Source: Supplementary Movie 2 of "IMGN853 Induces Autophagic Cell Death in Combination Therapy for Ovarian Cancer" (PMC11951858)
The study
The authors test IMGN853 (mirvetuximab soravtansine), an antibody-drug conjugate that targets folate receptor 1 (FOLR1) and carries a maytansinoid payload that disrupts microtubules, in ovarian cancer cells and mouse tumour models, alone and with other drugs.

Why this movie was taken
It is the drug-treated half of a pair; Movie 1 shows cells given control formulation buffer. Human OVCAR-8 cells (high-grade serous ovarian cancer, FOLR1-positive) stably express the autophagy marker LC3 tagged with both GFP (green) and RFP (red). GFP is acid-sensitive and is lost when autophagosomes fuse with lysosomes, while RFP is stable; so green and red together (yellow) report LC3 before fusion, and red alone reports late-stage autolysosomes. Cells were treated with IMGN853 for 48 h, then imaged live at 37 °C and 5% CO2 on a Leica confocal microscope at 30-min intervals. Single panel, 42 frames; no clock is printed, and the text gives the imaging period inconsistently, so the exact times are unsure. Scale bar 100 µm.

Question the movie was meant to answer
How do the green and red LC3 signals, and the cells carrying them, behave over time under IMGN853?

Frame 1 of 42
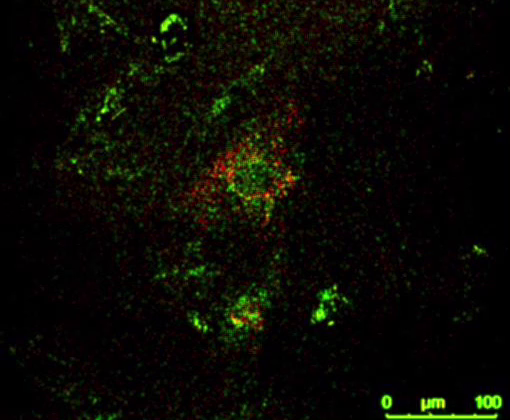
These OVCAR-8 cells are 48 h into IMGN853, which binds FOLR1, is internalised and is broken down in lysosomes to release its maytansinoid payload. The payload blocks microtubule assembly, so it can arrest mitosis and also hinder the transport that brings autophagosomes to lysosomes. Autophagy normally wraps damaged cytoplasm in LC3-coated membranes, then digests it after lysosomal fusion. The tandem LC3 reports that step, because acid quenches GFP and spares RFP. The movie asks whether drugged cells complete this flux, stall or die.

At the start, cells sit at different stages. The large central cell carries RFP-only puncta around a rounder zone of diffuse GFP about 30 µm across, probably its nucleus, with double-positive puncta along the rim. Autophagosomes and acidified autolysosomes therefore coexist, so at least some fusion has occurred despite the drug. The cell spans roughly 90 µm, but size alone does not suggest polyploidy after failed mitosis: the buffer-treated cell in the companion movie stretches about 190 µm. A smaller cell below it also mixes both signals. Several compact clusters and a ring-like body are mostly GFP; they may be cells with little acidified LC3, but weak RFP detection or autofluorescent dying cells could look the same. One frame shows LC3 state, not its rate of turnover.

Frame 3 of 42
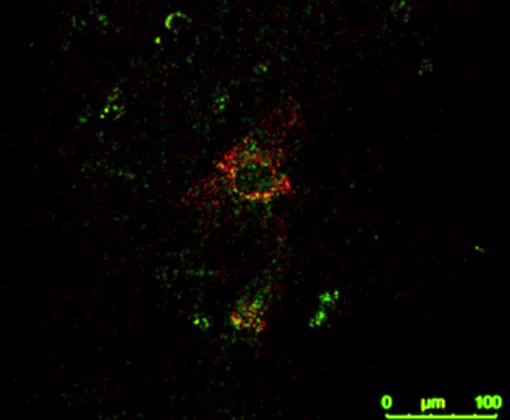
The large central cell keeps its acidified LC3 pool close to the nucleus. RFP-only autolysosomes still gather on two sides of the nucleus and reach into the cell's arms, while double-positive puncta line the lower nuclear rim. The zone inside is now darker and clearly bounded, which supports reading it as a nucleus that excludes LC3 vesicles.

Weaker GFP here should not be read as a burst of fusion: GFP haze drops in a single step across the whole field, even between cells, so focus or detection probably changed. Autophagosomes and autolysosomes still coexist in this cell and in the smaller one below it, so flux is neither clearly blocked nor clearly finished.

Microtubule loss usually scatters lysosomes, so the perinuclear crowding may mean some transport survives, or simply that the cell is thickest there. The compact GFP-dominated bodies gain no obvious RFP, so they show no sign of maturing, as expected of stalled or dead cells.

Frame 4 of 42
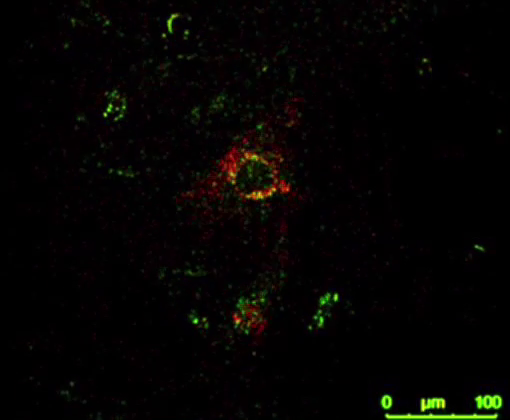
The large cell holds two LC3 pools side by side, with little sign of one converting into the other over this interval. Double-positive puncta, probably autophagosomes that have not yet acidified, now outline more of the nuclear rim, including its upper edge. The RFP-only autolysosomes stay clustered at its two shoulders. If fusion were rapidly clearing the rim pool, those puncta should lose GFP, but the lower rim stays double-positive. That could mean slow fusion, weak acidification, or new autophagosomes replacing those consumed; a small focus shift could also sharpen the rim.

The enclosed zone is about 28 µm across, large for a nucleus, but the buffer-treated cell in the companion movie encloses a nucleus of similar order. Nuclear size therefore does not show polyploidy after failed mitosis, and without a DNA marker even a large vacuole remains possible.

In the smaller cell, RFP-only signal stands out more at the lower end and GFP at the upper end, hinting at some maturation, but one noisy step cannot establish it. The compact GFP-dominated bodies remain in place without clear RFP gain.

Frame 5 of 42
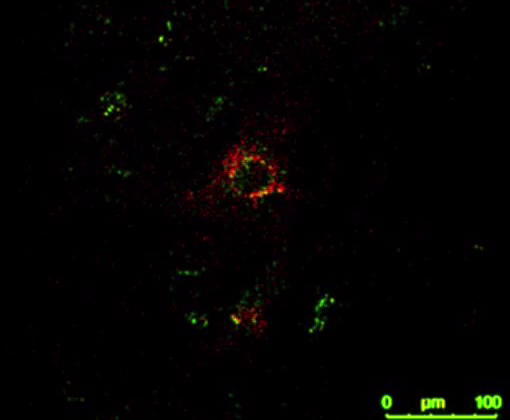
The large cell may be acidifying part of its perinuclear autophagosome pool: the double-positive rim from the last note shifts toward RFP around most of its circumference, with a short row of double-positive puncta persisting at the lower right and a few along the upper edge. Fusion with lysosomes would do this, because acid quenches GFP while RFP persists. That weakens the earlier impression that the two pools were not interconverting, but the evidence is thin. The rim's GFP-to-RFP ratio falls by about a third, haze in both channels falls across the field, and the compact GFP-dominated bodies also lose roughly a quarter to a third of their GFP without gaining RFP. Detection or focus could therefore account for much of the shift.

The smaller cell gives a mixed answer. GFP fades from its upper end, yet a spot on its left edge that was mostly RFP now carries both signals. Acidified LC3 should not regain GFP unless pH rises, so new or moving vesicles are likelier. Both cells keep their position, with no sign of death.

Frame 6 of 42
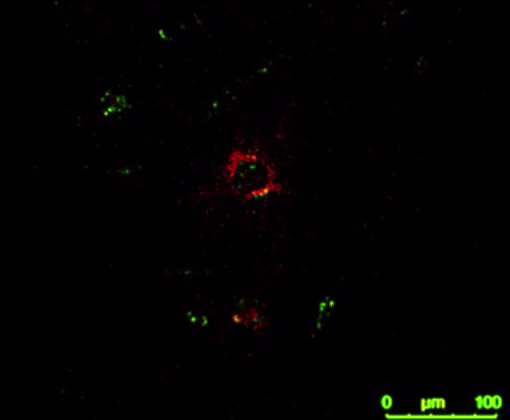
The large cell now shows mostly acidified LC3 around its nucleus. The upper and left rim, which mixed both signals one frame ago, reads almost purely RFP, as expected if autophagosomes there have fused with lysosomes and their GFP is quenched. A short row of double-positive puncta persists along the lower rim. That patch has lasted since the first frame; autophagosomes often fuse within tens of minutes, so it probably reflects stalled fusion or steady replacement.

Detection or focus may exaggerate the GFP loss. Haze and faint peripheral RFP drop across the field, and the GFP-dominated body to the lower right loses nearly half its GFP. The body beyond the large cell's upper left barely dims, though, while the rim's GFP-to-RFP ratio falls by more than half, so some of the change is probably local.

The smaller cell follows the same trend: GFP at its upper end is nearly gone, while its left-edge spot stays double-positive. The compact bodies still gain no clear RFP, and both cells hold their positions.

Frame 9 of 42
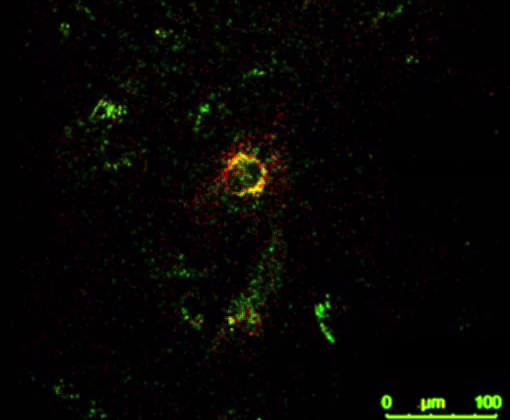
The large cell's perinuclear LC3 turns double-positive again. GFP returns first as a few puncta on the upper rim, then spreads along the upper and lower edges, and now nearly the whole rim carries both signals, with RFP-only LC3 left mainly outside it. Autophagosomes may be arriving or forming faster than they fuse, as expected if the payload hinders vesicle transport; a rise in lysosomal pH could also restore GFP. The earlier, patchy steps are better evidence than the last one, because in the final jump GFP and RFP haze rise across the whole field and the GFP-dominated bodies brighten too, suggesting a detection or focus change.

The smaller cell shows a GFP-rich process reaching toward the large cell. Faint signal lay along the same path in the opening frames, so this is existing cytoplasm made visible rather than growth.

The compact GFP-dominated body beside it lengthens into a streak before the main rise in haze. It may be a living cell with mobile LC3, or loose material turning or drifting. It still gains no clear RFP.

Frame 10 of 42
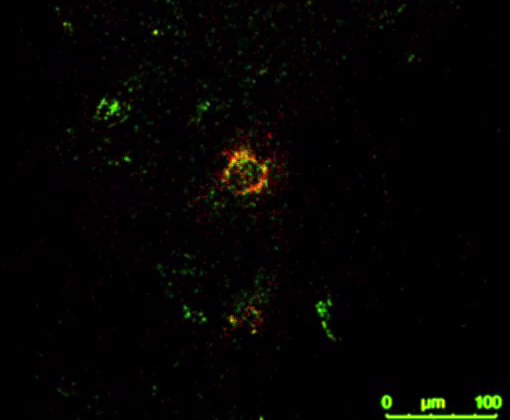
The large cell keeps a largely double-positive LC3 rim, with only a regional tip toward acidification. The lower and lower-right rim, where double-positive autophagosomes had lingered longest, loses about a third of its GFP relative to RFP and becomes a patchwork of RFP-rich and mixed spots, as expected if some of those vesicles fused and acid quenched their GFP. The upper rim barely loses ratio and thickens into a mixed cap, and the left rim becomes more mixed. That regional difference is hard to explain by the field-wide GFP drop alone, although a focus shift could contribute, since puncta also appear across the nuclear zone.

Because the rim has swung both ways within a few frames, neither the gain nor the loss of GFP should be read as a lasting change in flux. Some fusion probably continues while autophagosomes are replenished.

The smaller cell's process toward its neighbour largely disappears with the haze, which fits altered visibility better than rapid retraction. Its left-edge spot stays double-positive beside RFP-rich vesicles. The elongated GFP-dominated body holds its shape and still gains no clear RFP.

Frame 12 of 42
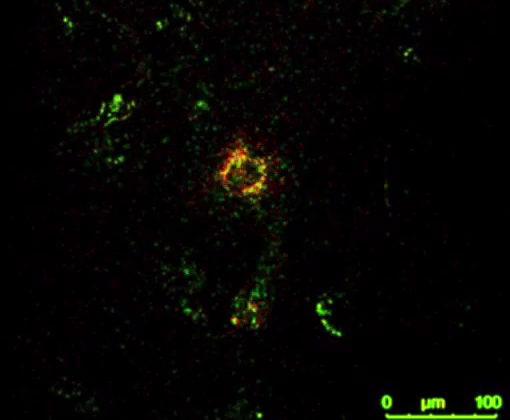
The large cell ends this interval with both LC3 signals around almost its whole nuclear rim. At first the rim as a whole shifts toward RFP while the lower-right patch keeps its mixed signal and condenses; then GFP rises all round as the haze rises, with RFP-rich LC3 left outside the upper rim. The lower-right patch changes least with the haze, so new or arriving autophagosomes probably replace those that fuse there, although a local rise in lysosomal pH would look the same. The final spread is less secure, because detection improves everywhere. Mixed puncta also extend from the upper cap across part of the nuclear zone; they may lie over the nucleus or in a fold of it.

The smaller cell's GFP-rich process reappears along its former path as the haze rises, which supports existing cytoplasm drifting in and out of detection.

The GFP-dominated bodies change shape: one bends into a hook, before the haze rises, and another, beyond the large cell's upper left, shows thread-like extensions only once it has risen. The hook could be mobile cytoplasm or loose material moving; the threads may simply have become detectable. Neither body shows sustained RFP gain.

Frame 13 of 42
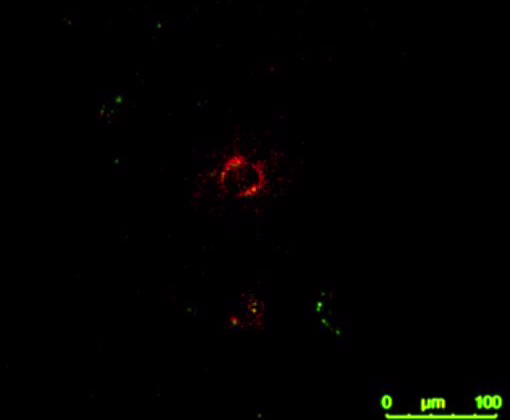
The large cell's nuclear rim again reads almost entirely RFP, as fusion and acidification would produce, but this single step cannot be taken as a burst of flux. GFP falls across the whole field, including in cells and bodies that show no maturation, so detection or focus accounts for much of it. RFP persists around the rim and in the cell's lateral arms, so a substantial acidified LC3 pool probably lay beneath the mixed signal. A few weakly double-positive spots survive at the upper cap and lower right rim, where autophagosomes have repeatedly lingered, suggesting incomplete fusion or continued replacement there.

The smaller cell likewise shows RFP-rich vesicles with a few mixed puncta, while its GFP-rich process vanishes with the haze.

The upper-left GFP-dominated body loses its threads and nearly all its GFP in the same step without gaining RFP, so its appearance depends strongly on detection. The hooked body keeps its outline as separate GFP spots, without clear RFP gain.

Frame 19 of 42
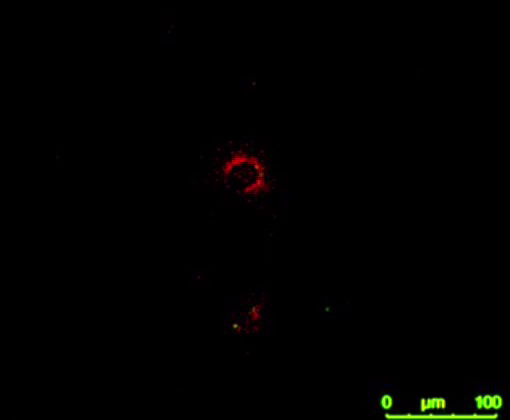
The large cell holds its LC3 mostly as RFP-rich autolysosomes crowded against the nucleus. The rim has stayed RFP-dominated through six intervals, unlike its earlier swings, with only a few changing double-positive spots. Fusion probably keeps pace with the supply of new autophagosomes, but this stretch coincides with almost no visible GFP anywhere in the field, so weakly fluorescent unfused autophagosomes could be hidden. RFP puncta in the lateral arms thin out, leaving a thick crescent open at the lower left. Autolysosomes may be moving inward on surviving microtubules, or the cell may be retracting, but dimming of faint puncta is equally possible.

The GFP-dominated bodies fade without gaining RFP: the hooked one dwindles to a single spot, after a partial rebound early on. Acidification should leave RFP behind, so bleaching, focus drift, detachment or breakdown fits better.

The smaller cell's left-edge spot flickers but stays mixed among dimmer RFP vesicles, which shows that strong GFP can still be detected.

The dark nuclear zone is now about 22 µm across, against about 28 µm in the opening frames. The nucleus may have shrunk, or a different level of the cell may be in focus.

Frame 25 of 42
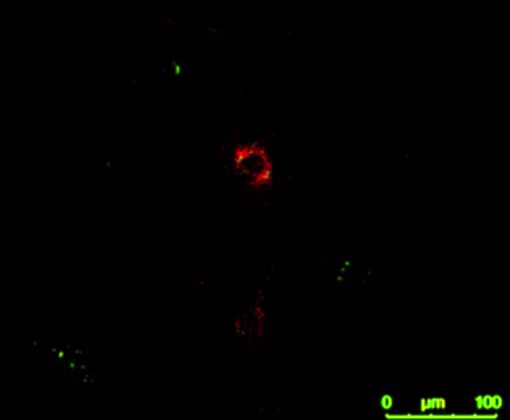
The large cell still maintains a mixed perinuclear LC3 pool within a mainly RFP-rich rim, so the RFP-dominated stretch in the last note was not lasting completion of fusion. Double-positive puncta return along the upper-left and lower-right rim, gather most densely at the lower right, then thin to a few spots among RFP-rich autolysosomes. This fits autophagosomes arriving and partly acidifying, but their return coincides with GFP reappearing in bodies across the field, so a focus or detection change probably exposed some of them.

The GFP-dominated bodies do not come back where they faded. The nearest reappears about 25 µm away, and others light up in new places, so they may be drifting material or different bodies altogether. They still show no sustained RFP gain.

The large cell's nuclear zone and rim shift about 10 µm, partly away from the smaller cell, which barely moves, while peripheral RFP puncta thin further. The large cell may be migrating or retracting; its edge is unseen. The smaller cell's left-edge mixed spot flickers, then disappears, leaving faint RFP vesicles and weak GFP puncta. Neither cell shows clear death.

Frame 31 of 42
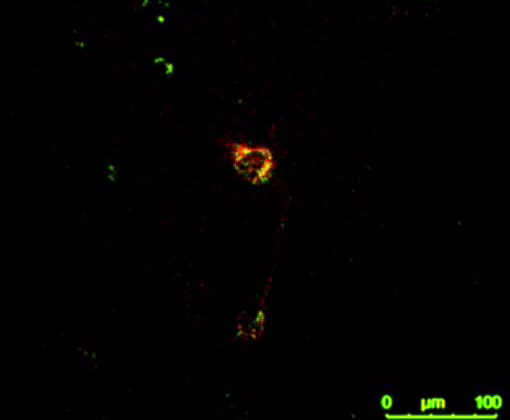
The large cell again holds much of its perinuclear LC3 in a double-positive, probably unacidified state. Its rim stays RFP-rich for four intervals; then mixed signal builds along the lower right and spreads around most of the rim over the last two. Autophagosomes may be outpacing fusion, or lysosomal pH may be rising. The patchy start suggests a local change, but the final spread coincides with more speckle across the field, so detection or focus contributes.

The smaller cell gains a GFP-rich cluster at the base of its process, and its left-edge mixed spot reappears, so its earlier disappearance was not lasting clearance. A beaded, RFP-rich process now traces a path of about 100 µm toward the large cell; intermittent glimpses favour improved visibility over sudden growth.

The GFP-dominated body between them and to the right forms a broken ring, then vanishes as detection improves elsewhere. It probably detached or left the focal plane; RFP gain never precedes its loss, so maturation is a poor explanation.

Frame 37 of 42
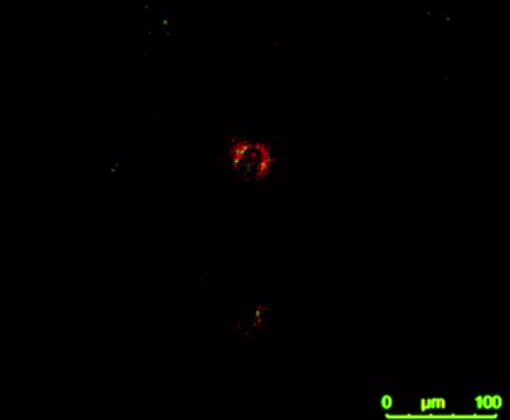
The large cell's perinuclear LC3 moves back to a mainly acidified state, so the last note's idea that autophagosomes were outpacing fusion does not hold as a trend. The double-positive rim first condenses into two foci, at the upper left and lower right. These then shrink to scattered mixed puncta in an RFP-dominated crescent that lasts five frames. Clustered autophagosomes fusing with lysosomes would look like this, although the field-wide speckle also fell at the first step. Two GFP-dominated bodies later flare while the rim stays RFP-rich, so lost GFP detection alone is a weaker explanation. The remaining mixed puncta suggest continued supply or slow fusion.

The smaller cell keeps its mixed cluster at the base of its process until the last interval, when RFP dims as well. Acidification spares RFP, so focus drift or LC3 loss fits better. Its process fades from view early.

The GFP-dominated bodies flare and vanish within one or two intervals without gaining RFP, which suggests loose, drifting material. Neither cell clearly dies.

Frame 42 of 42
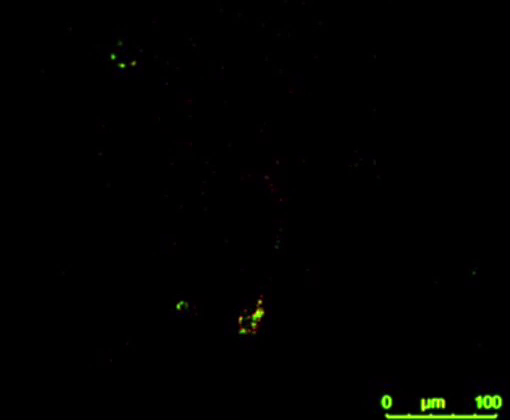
The large cell probably dies here, passing straight from a mainly RFP-rich LC3 crescent to collapse. Within one interval its roughly 35 µm perinuclear ring becomes a ragged, intensely double-positive clump displaced about 20 µm. The clump rounds into a ball about 13 µm across with GFP-rich fragments around it, roughly 30 µm from the old ring centre, shrinks over the next two frames and is gone by the last. Compaction, fragments and displacement suggest apoptosis with loss of attachment, although no death marker confirms it. Mitotic rounding fits poorly because no daughters appear. The drug need not be the cause: the buffer-treated cell in the companion movie also ends as round double-positive blobs within one interval, after a long brightening.

GFP returns too abruptly for new autophagosomes alone. The cell's total GFP rises about fivefold while its total RFP falls slightly, as expected if leaking or neutralised lysosomes unquench GFP. Crowding should brighten both tags in place rather than add GFP, though it could lift faint GFP into detection. This double-positive signal need not mean blocked fusion.

The smaller cell survives and recovers its mixed cluster, adding double-positive puncta around a dark centre, so the dimming in the last note was not lasting LC3 loss. Its autophagosomes may be accumulating, or its lysosomes losing acidity. Faint puncta along the old path toward the large cell may be remnants of a process.

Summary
IMGN853 enters cells through FOLR1, and lysosomal breakdown frees a payload that disrupts microtubules. Autophagosomes carry LC3 with both tags; fusion with acidic lysosomes quenches GFP and leaves RFP. Times assume 30-min intervals from frame 1, after 48 h of drug; frame 2 repeats frame 1, so they may run half an hour long.

Two cells can be followed. The large one starts with RFP-only autolysosomes beside double-positive puncta around its probable nucleus. Its rim swings between mixed and RFP-rich states (RFP-rich at frame 6, 2.5 h; mixed at frames 9–12, about 4–5.5 h; RFP-rich at frames 13–29, about 6–14 h, with a few mixed puncta returning from frame 22), largely in step with field-wide detection changes. Peripheral RFP thins, leaving a perinuclear crescent. Mixed signal returns by frame 31 (15 h) and recedes by frame 37 (18 h). Between frames 37 and 38 the ring collapses into a double-positive clump, which rounds, shrinks and is gone by frame 42 (20.5 h), probably by death. The smaller cell persists, RFP-rich but faint at frame 25 (12 h) and strongly mixed by frame 42. GFP-dominated bodies come and go without sustained RFP gain.

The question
Partly answered. In the large cell, perinuclear LC3 is RFP-dominated for long stretches, so autophagosomes probably reach acidic lysosomes under IMGN853. Double-positive puncta keep returning, which fits continued supply or slow fusion. The single buffer-treated cell in Movie 1 differs: nearly all its RFP-bright signal also carries GFP in every frame sampled, even when background GFP is low, whereas in the drug movie up to 98% of RFP-bright area is GFP-poor. That supports more acidified LC3 with the drug. The comparison is one field against one cell, imaging settings may differ, and the rim's GFP-to-RFP ratio closely follows GFP elsewhere in the field, so the ratio is not a clean measure of fusion. Collapse does not separate the conditions, because the control cell also ends as round double-positive blobs. Death is unmarked in both.

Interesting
1. The large cell's total GFP rises about fivefold as it collapses, while its total RFP falls slightly. This favours lysosomes leaking or losing acidity during death over crowding alone, unless crowding lifted faint GFP into detection. Confidence: moderate for the event, low for the cause. Test with a galectin-3 lysosomal damage reporter, a pH probe and a caspase-3/7 dye, imaged every few minutes.

2. LC3 vesicles stay clustered around the nucleus and appear to acidify although a maytansine analogue depolymerises interphase microtubules (PMC3790769). In HeLa cells vinblastine blocks autophagosome–lysosome fusion but nocodazole does not, which was attributed to surviving acetylated microtubules (PMC2995476). Some tracks may survive here; the control cell's LC3 is also perinuclear, so clustering is not itself a drug effect. Confidence: moderate for clustering, low for transport. Test by imaging acetylated tubulin and LAMP1 in z-stacks, with dynein inhibition and a dose series.

3. The two drugged cells diverge: one is lost, while the other ends with more double-positive LC3. Drug uptake, FOLR1 level, timing or light damage could set fate, and late GFP could mean stalled fusion or weaker acidification. Confidence: low, with one cell each. Test by tracking many drug- and buffer-treated cells with FOLR1 and DNA labels under identical settings, plus bafilomycin to measure flux.

